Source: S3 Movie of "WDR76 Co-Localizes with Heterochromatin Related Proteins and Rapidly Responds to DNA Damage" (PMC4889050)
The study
The authors identify proteins that purify with human WDR76, a poorly characterized protein, and with histones. They then use a laser to damage DNA in a small part of the nucleus of living cells and film tagged proteins.

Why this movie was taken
It examines WDR76 alongside RPA1, a protein with a known role in DNA repair. Human HEK293FRT cells stably express Halo-WDR76 (left, red, TMRDirect ligand) and transiently express CLIP-RPA1 (middle, green, CLIP-Cell 505 ligand); right, merge. Cells were pretreated with Hoechst dye, which sensitizes them to the laser; it is not shown as a separate panel. A 405-nm laser was aimed at a stripe of about 1 x 9 µm centred in the nucleus for about 5 s. Where several cells are in view, they were not damaged simultaneously. The exact moment of each laser exposure is not marked in the frames seen. Spinning disk microscope, 40x objective; 56 frames, printed clock 0.0 to 69.6 s, so about 1.3 s apart. Scale bar 5 µm.

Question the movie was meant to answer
Does the distribution of WDR76 and of RPA1 in the nucleus change after laser microirradiation and, if so, where, when and how do the two compare?

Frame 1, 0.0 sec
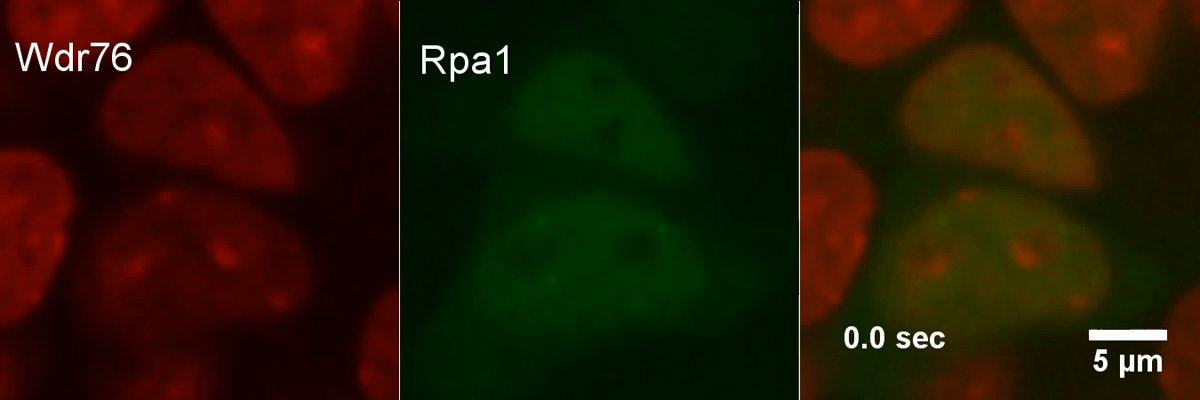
These HEK293 nuclei are in a resting distribution, with no stripe of either protein in any of them, so they serve as the baseline before a visible damage response. RPA1 is the large subunit of RPA, the trimer that coats single-stranded DNA during replication and repair. At a double-strand break it typically loads after nucleases have resected an end, which usually takes minutes, though other lesions can expose single strands sooner. WDR76 is a poorly characterized WD40-repeat protein; such propeller domains commonly serve as docking platforms, and its co-purification with histones suggests a link to chromatin. Hoechst bound to DNA lets the 405-nm laser make a mixture of lesions, including strand breaks, in a narrow stripe, so a protein that diffuses freely and then binds there should accumulate as a line.

Halo-WDR76 is nuclear in every cell, spread through the nucleoplasm but enriched in patches beside nucleoli and at the nuclear edge, probably compact heterochromatin. Only the two central cells clearly express CLIP-RPA1, as expected from transient transfection. Their RPA1 fills the nucleoplasm, with weaker signal in the cytoplasm, and is depleted from round areas that are probably nucleoli; WDR76 patches lie against or within these. The lower nucleus has a few faint RPA1 specks, possibly replication or spontaneous-damage sites.

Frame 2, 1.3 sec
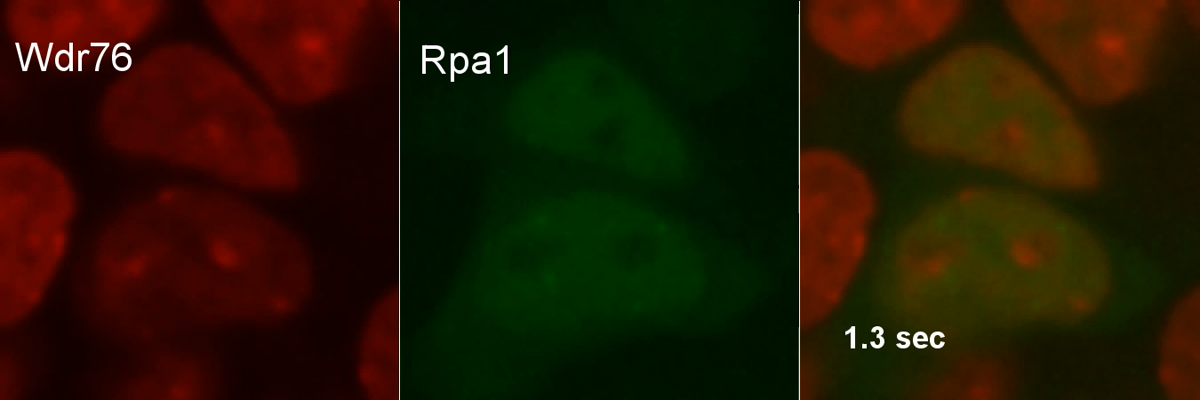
Neither protein has visibly redistributed: no stripe of WDR76 or RPA1 crosses any nucleus, so the cells still serve as a baseline. A damage site could exist before enough protein has gathered to be seen, but both central nuclei also keep their full WDR76 and RPA1 signal. In companion movies of this study the 405-nm laser bleaches part of the tagged protein in the nucleus it hits, so the laser has probably not fired yet.

The WDR76 patches beside the nucleoli and at the nuclear edge keep their places, which fits attachment to slow-moving chromatin, although individual WDR76 molecules could still be exchanging there quickly. RPA1 remains nucleoplasmic and depleted from the probable nucleoli. In the lower nucleus, the RPA1 speck near the right-hand nucleolus persists, so it is probably a real focus, while other specks are too close to the noise to count as new recruitment.

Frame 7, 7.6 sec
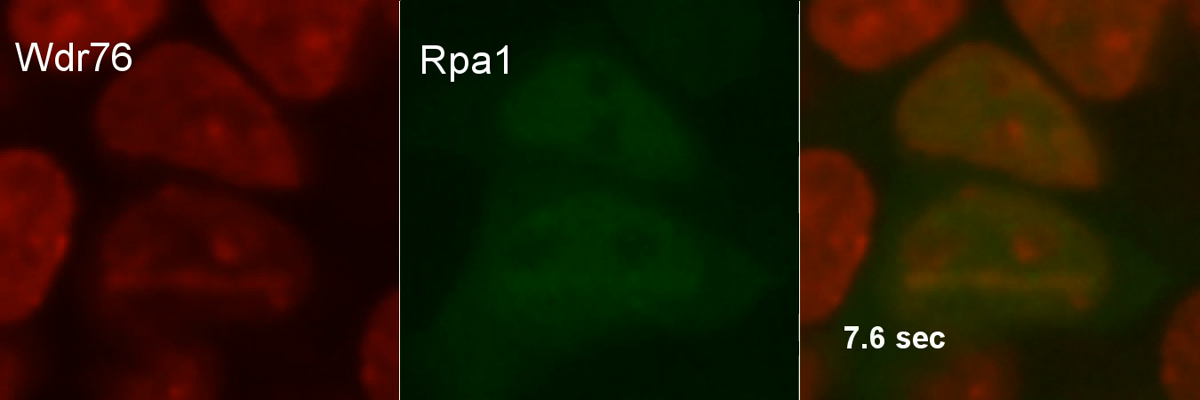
The laser has hit the lower nucleus, and WDR76 is gathering on the damaged chromatin. RPA1 dims by about an eighth throughout this nucleus at 3.8 s, and at 5.1 s WDR76 beside the future line drops by about a quarter, while the upper nucleus keeps its signal. So sudden a loss, confined to one cell, is most likely bleaching by the laser, which therefore fired at about 3.8 s on the clock. A faint WDR76 line first stands out at 5.1 s because it holds its level while its surroundings dim; it then truly brightens over the next two frames, about 1 µm wide, below the nucleoli. Such speed implies a mobile WDR76 pool captured by a signal made almost at once, perhaps broken DNA itself, poly(ADP-ribose) made by PARP1 or rapidly altered chromatin.

The WDR76 patches beside both nucleoli and at the upper nuclear edge dim in the same frame, roughly in step with the nucleoplasm, so bleaching explains most of the first drop. The smaller loss that follows may be WDR76 leaving for the lesions.

RPA1 also forms a faint band along the same line, roughly doubling its small contrast there by 7.6 s. Its enrichment is far weaker than WDR76's but is not clearly later in onset. Part of so early a band could be laser-converted Hoechst, which can shine in this channel (PMC6392149).

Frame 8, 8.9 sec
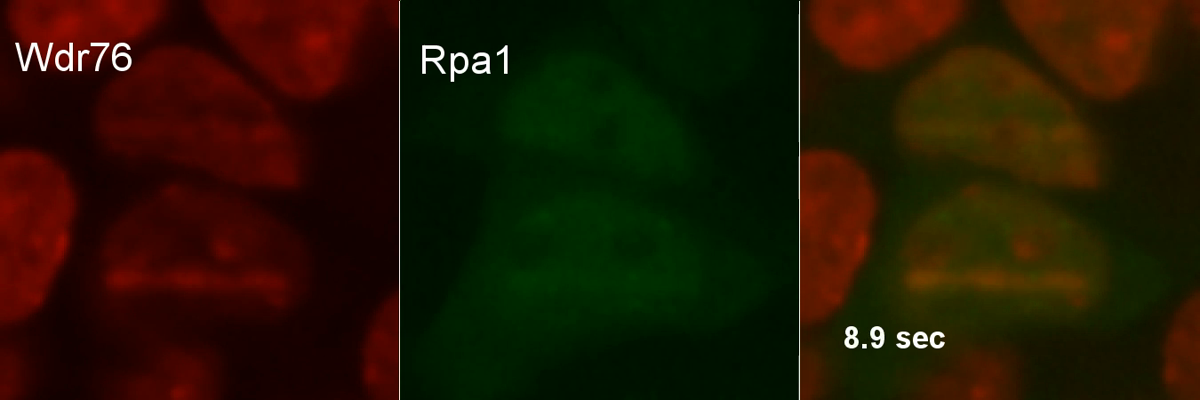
The upper nucleus has now been hit and begins its own damage response. RPA1 dims throughout it at 7.6 s, and now WDR76 beside the line drops by about a quarter, the same laser mark the lower nucleus showed 3.8 s earlier on the clock. A faint WDR76 line crosses it at nucleolar level. A second cell repeating the response makes a chance rearrangement unlikely.

The bright WDR76 patch beside the upper nucleolus lies almost on this line and largely vanishes in the same frame, while most patches in neighbouring nuclei persist. Laser bleaching therefore explains its loss most simply, though some WDR76 may also leave that site.

In the lower nucleus the WDR76 stripe jumps by about twice as much as in the frames before. Undamaged neighbours also shift more than usual between these two frames, so the clock probably leaves out the roughly 5 s laser exposure. The extra gain then reflects continued binding during an uncounted pause. Binding is stronger in some segments, perhaps reflecting uneven chromatin or Hoechst density.

RPA1 keeps its weak band on the lower line, already about half-way to its likely strength if WDR76's pace is a guide, and a barely visible band emerges along the left of the upper line. Its enrichment is much smaller than WDR76's, but a delay in its onset is not clear.

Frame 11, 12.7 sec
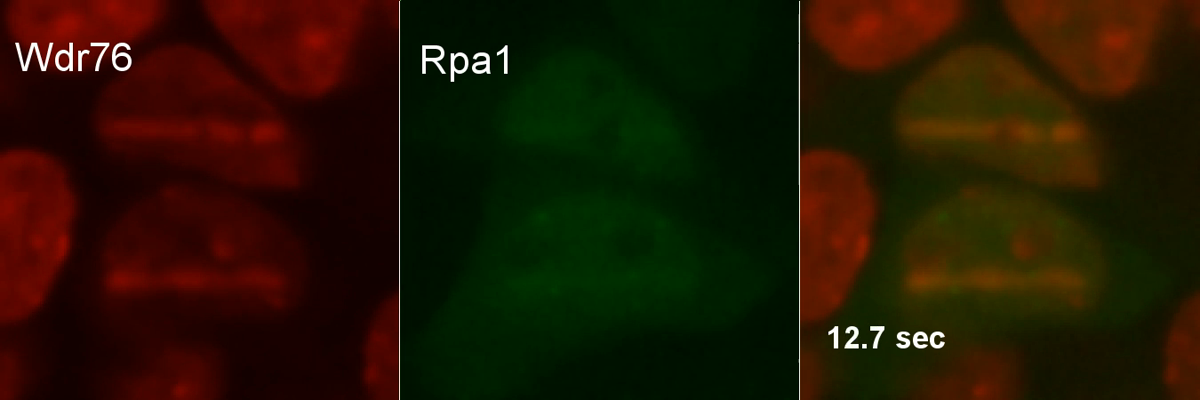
The upper nucleus is rapidly loading WDR76 onto its damaged chromatin: the line, barely visible at 8.9 s, strengthens in each frame until it matches the lower nucleus's in brightness. Its left part is continuous, and further right it breaks into segments. One segment lies at the edge of the RPA1-poor nucleolar area, where the WDR76 patch had been, with a dip beside it inside that area. A second dip lies in nucleoplasm where RPA1 is not depleted but WDR76 was already sparse. The segments therefore follow the earlier WDR76 pattern about as well as they follow the nucleolus. WDR76 elsewhere in this nucleus dims only slightly after its sudden laser-linked drop, which fits a mobile pool being captured or mixing with bleached molecules.

The lower nucleus's stripe has nearly stopped brightening, so net accumulation there has slowed within about 4 to 8 s of its first appearance on the clock, and somewhat longer if the clock skips the laser exposure. Binding and release may be approaching balance, or the early signal or free WDR76 may be limiting. The stripe stays narrow, with no sign of spreading into flanking chromatin.

RPA1 keeps a weak band in the lower nucleus and strengthens slightly along the upper line, on both sides of the nucleolus. Its enrichment is still far smaller than WDR76's, consistent with little exposed single-stranded DNA so far.

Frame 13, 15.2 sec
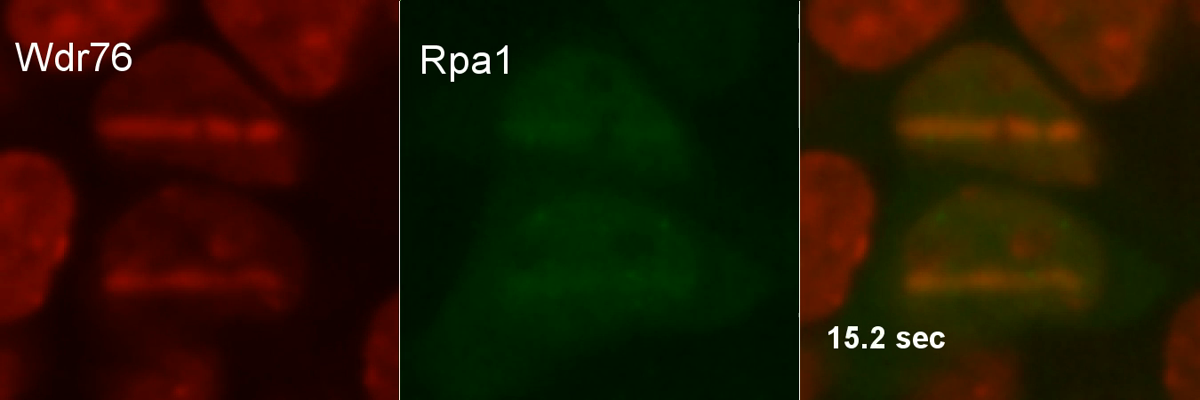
The upper nucleus is still loading WDR76 onto its damaged chromatin, and its stripe is now brighter than the lower nucleus's. Nearly all the gain comes in one step by 13.9 s, when undamaged neighbours also shift abruptly. The clock has therefore probably skipped another pause of a few seconds, during which WDR76 went on binding, and the real loading was smoother and longer than the clock implies. The segment at the edge of the nucleolar area fills as strongly as the rest, although RPA1 is scarce there. WDR76 thus binds at the place of its former patch, perhaps on compact chromatin around the nucleolus.

The lower nucleus's stripe gains only a few per cent, so it is close to its plateau. Its right perinucleolar WDR76 patch has almost stopped fading, at roughly half its original contrast. Most of that loss came with the laser, so little WDR76 is being drawn from this site now.

RPA1 now forms a more convincing band in the upper nucleus, on both sides of the nucleolus. Both RPA1 bands remain faint, so little RPA1 has gathered. The lower nucleus's specks away from the stripe persist and are probably unrelated to the laser.

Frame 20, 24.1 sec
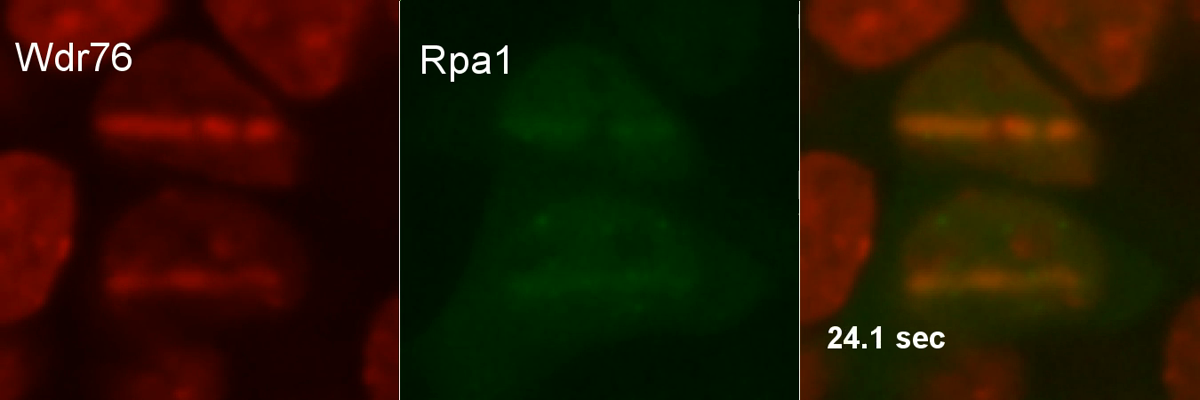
RPA1 is still slowly gathering on the damaged chromatin while WDR76 reaches its plateau, so the two proteins follow different kinetics at the same lesions. In both nuclei the RPA1 band becomes modestly clearer over these 9 s. In the upper nucleus it is interrupted at the nucleolus, which was already poor in RPA1 before the damage. A bright WDR76 segment reaches partly into this gap, so the two proteins do not share all of the damaged chromatin. WDR76 may bind compact perinucleolar chromatin where RPA1 has little access or little single-stranded DNA. Early end resection could supply RPA1's substrate, but gaps opened during base or nucleotide excision repair are also plausible this soon, and these frames cannot separate them.

WDR76 in the upper nucleus gains about another fifth of its contrast, mostly in one step near 20 s, when neighbours again shift abruptly, probably another uncounted pause. It then holds steady, bright and narrow. The lower nucleus's stripe peaks near 17.7 s and then dims slightly, perhaps because release there is starting to exceed binding. Its right perinucleolar WDR76 patch stays dim, without recovery or much further loss.

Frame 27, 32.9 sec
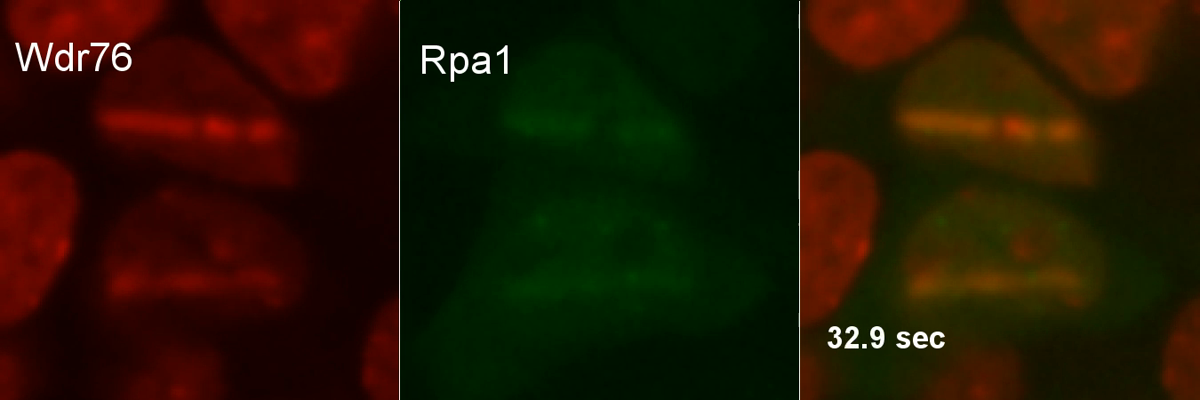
WDR76 is now past its peak on the damaged chromatin in both nuclei, while RPA1 holds or slowly gains there. Each WDR76 stripe loses roughly a tenth of its contrast over these 9 s, the right part of the upper one a little more. The lower nucleus began this decline first. Undamaged neighbours stay about as bright, and nucleoplasm beside the upper stripe brightens slightly, so general bleaching explains the loss poorly. Release is probably starting to outpace binding, perhaps as an early signal such as poly(ADP-ribose) is removed. The stripes widen by only a few per cent, so slight chromatin spreading or defocus can contribute little. The upper stripe still looks stronger because it started from a higher peak.

RPA1 becomes a little clearer in the upper nucleus left of the nucleolar gap, and its lower band holds steady despite the WDR76 loss. This fits RPA1 following a different substrate, probably slowly exposed single-stranded DNA, although the gain is small.

The upper stripe tilts slightly in both proteins together, as expected if both are bound to the same chromatin while it shifts or the nucleus turns a little.

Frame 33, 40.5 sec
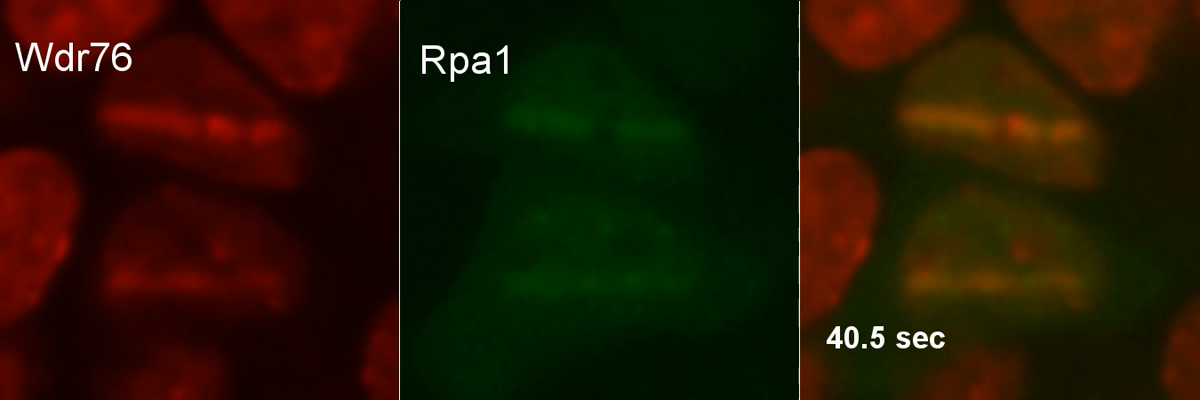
Both nuclei go on losing WDR76 from damaged chromatin. The upper stripe loses about another eighth of its contrast over these 8 s, more in its right part, and the lower stripe about a tenth, while undamaged neighbours stay about as bright. The same order of gain, plateau and loss in two cells hit at different times points to a transient binding signal rather than general bleaching. Removal of poly(ADP-ribose) is one candidate, but the movie does not test it. WDR76 does not visibly rebuild the old perinucleolar patch in the lower nucleus, and nucleoplasm beside the upper stripe is slightly brighter than it was at 24.1 s, so released molecules are probably dispersing through the nucleoplasm.

RPA1 does not follow this loss: both bands persist, and the lower one is perhaps slightly clearer. RPA1 therefore probably binds a longer-lived substrate, such as single-stranded DNA. Whether it needs WDR76 to stay cannot be told, because most of the WDR76 gathered is still at the lesions.

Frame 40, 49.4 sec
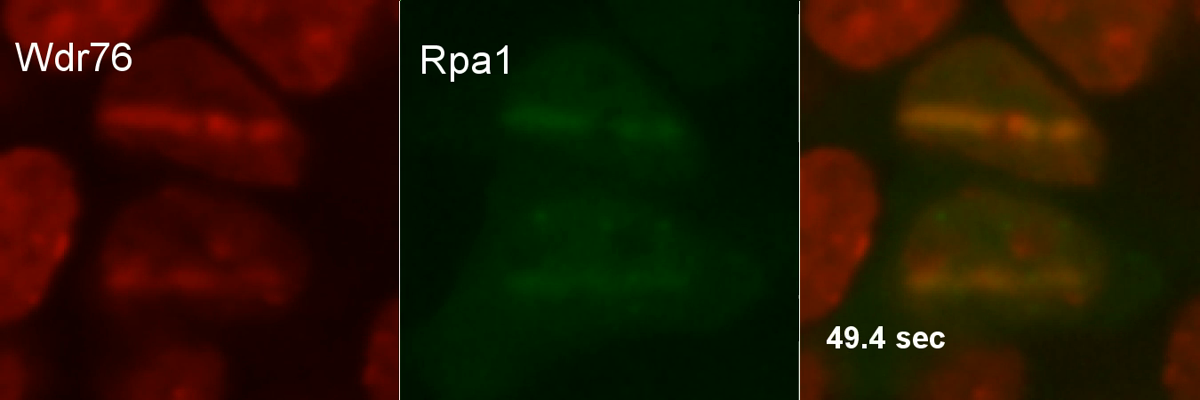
RPA1 is still gathering on the upper nucleus's damaged chromatin while WDR76 leaves the lower nucleus's. The upper RPA1 band gains about a fifth in contrast over these 9 s, on both sides of the nucleolar gap, while the lower band holds steady. Single-stranded DNA is therefore probably still being exposed, or RPA1 still filling it, at least in the upper cell.

The lower nucleus's WDR76 stripe dims by about another tenth, slowly and without a sudden step. The upper stripe changes little and remains distinct. Undamaged neighbours again change little, so release outpacing rebinding remains the best explanation in the lower cell. RPA1's share of the protein at the lesions rises in both nuclei, mainly through WDR76 loss in the lower and RPA1 gain in the upper.

The upper nucleus's RPA1 gap still holds part of a bright WDR76 segment. WDR76 therefore binds some damaged chromatin that holds little RPA1, perhaps compact perinucleolar chromatin where single-stranded DNA is scarce or RPA1 has poor access.

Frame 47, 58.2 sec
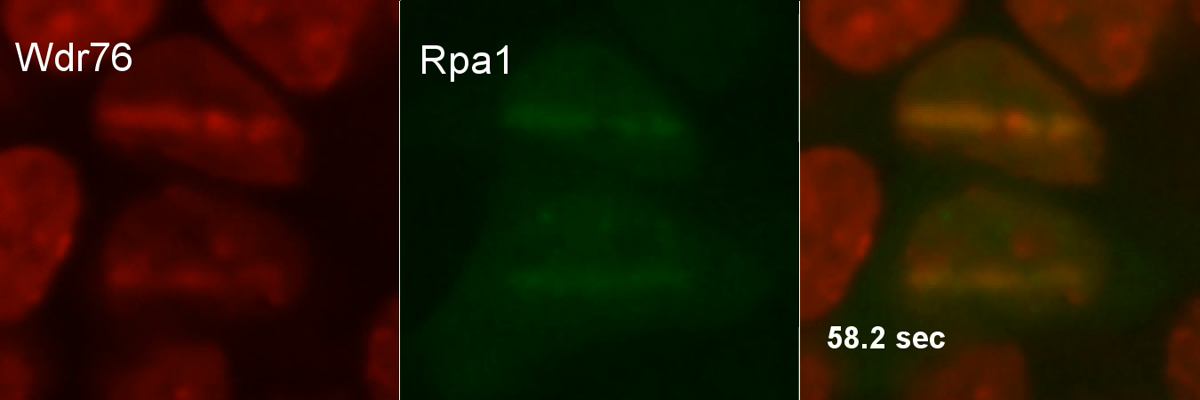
WDR76 is still slowly leaving the damaged chromatin in both nuclei, while RPA1 remains bound. The upper nucleus's WDR76 stripe dims a little and stands out less from the nucleoplasm. Its segment at the RPA1-poor gap is still bright, which supports the view that WDR76 holds some damaged chromatin that RPA1 barely occupies. In the lower nucleus, the stripe is now only modestly above the nucleoplasm. The loss is gradual, as expected if many WDR76 molecules unbind independently while their binding signal decays, rather than being released all at once.

RPA1's bands neither fade with WDR76 nor clearly grow; the lower one looks slightly crisper at the end, but by no more than the frame-to-frame variation. Its substrate, probably single-stranded DNA, therefore seems to persist without much net increase. The lower nucleus's upper-left RPA1 speck also persists away from the stripe, so laser recruitment has not visibly emptied that pre-existing focus.

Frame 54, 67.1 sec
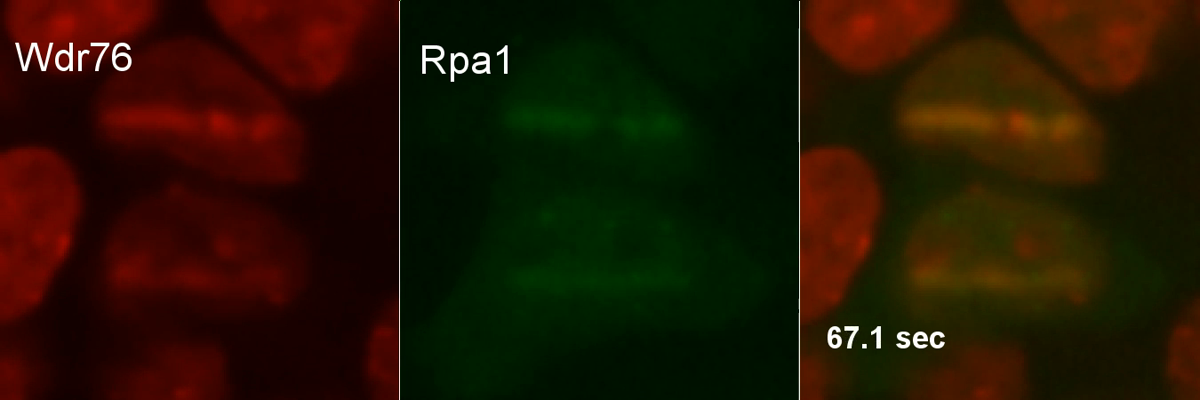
Both proteins have settled into slow change at the lesions. The WDR76 stripes lose at most a little more, and RPA1 keeps both bands without a clear gain or loss. Most of the WDR76 release visible in this movie therefore came earlier, and what remains probably reflects continued exchange on a weakening or residual binding signal.

The upper stripe still looks far more distinct than the lower one, but mainly because it reached a higher peak. The lower stripe keeps about half of its peak contrast, the right part of the upper stripe also about half, and its left part about 70 per cent. Retention therefore varies as much within one nucleus as between the two, and lesion load or local chromatin probably matters more than the few seconds between the two laser hits.

The upper nucleus's RPA1-poor area still holds part of a bright WDR76 segment, so the two proteins continue to occupy partly different damaged chromatin. The old perinucleolar WDR76 patch in the lower nucleus has not recovered.

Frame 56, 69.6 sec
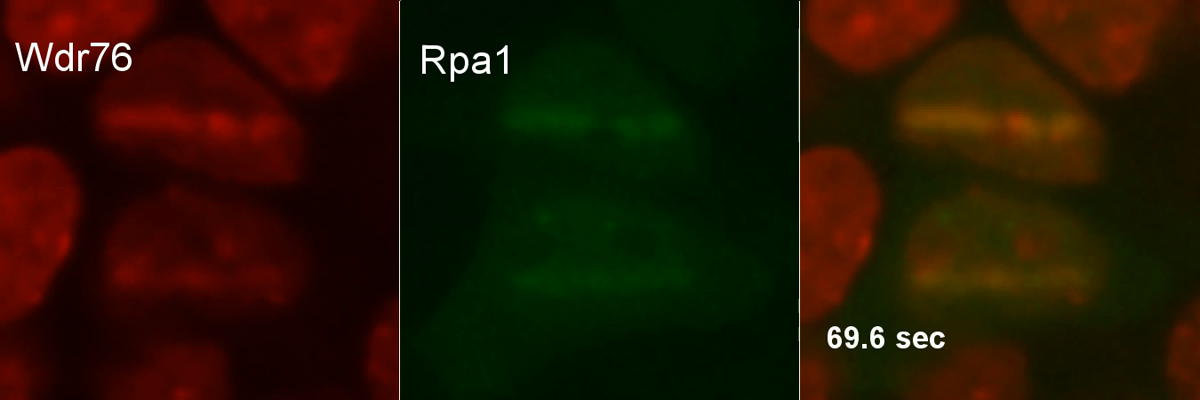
Neither protein visibly redistributes over these last 2.5 s. WDR76 remains on the damaged chromatin in both nuclei, faintly in the lower and distinctly in the upper, and RPA1 keeps both bands, with differences no larger than frame-to-frame variation. The upper nucleus's RPA1-poor segment still carries WDR76, and the lower nucleus's RPA1 speck stays outside the stripe.

The movie therefore ends with the response unfinished. WDR76 arrived within seconds, plateaued and partly left, whereas RPA1 gathered more slowly and weakly and had not begun to leave after about a minute. Two nuclei showing this order suggest that the proteins read different features of the same lesions: WDR76 probably an early, decaying chromatin or poly(ADP-ribose) signal, RPA1 probably exposed single-stranded DNA. Shared location does not show that they bind each other, and a minute is too short to tell whether RPA1 would rise further as resection proceeds or whether WDR76 would return to its perinucleolar patches.

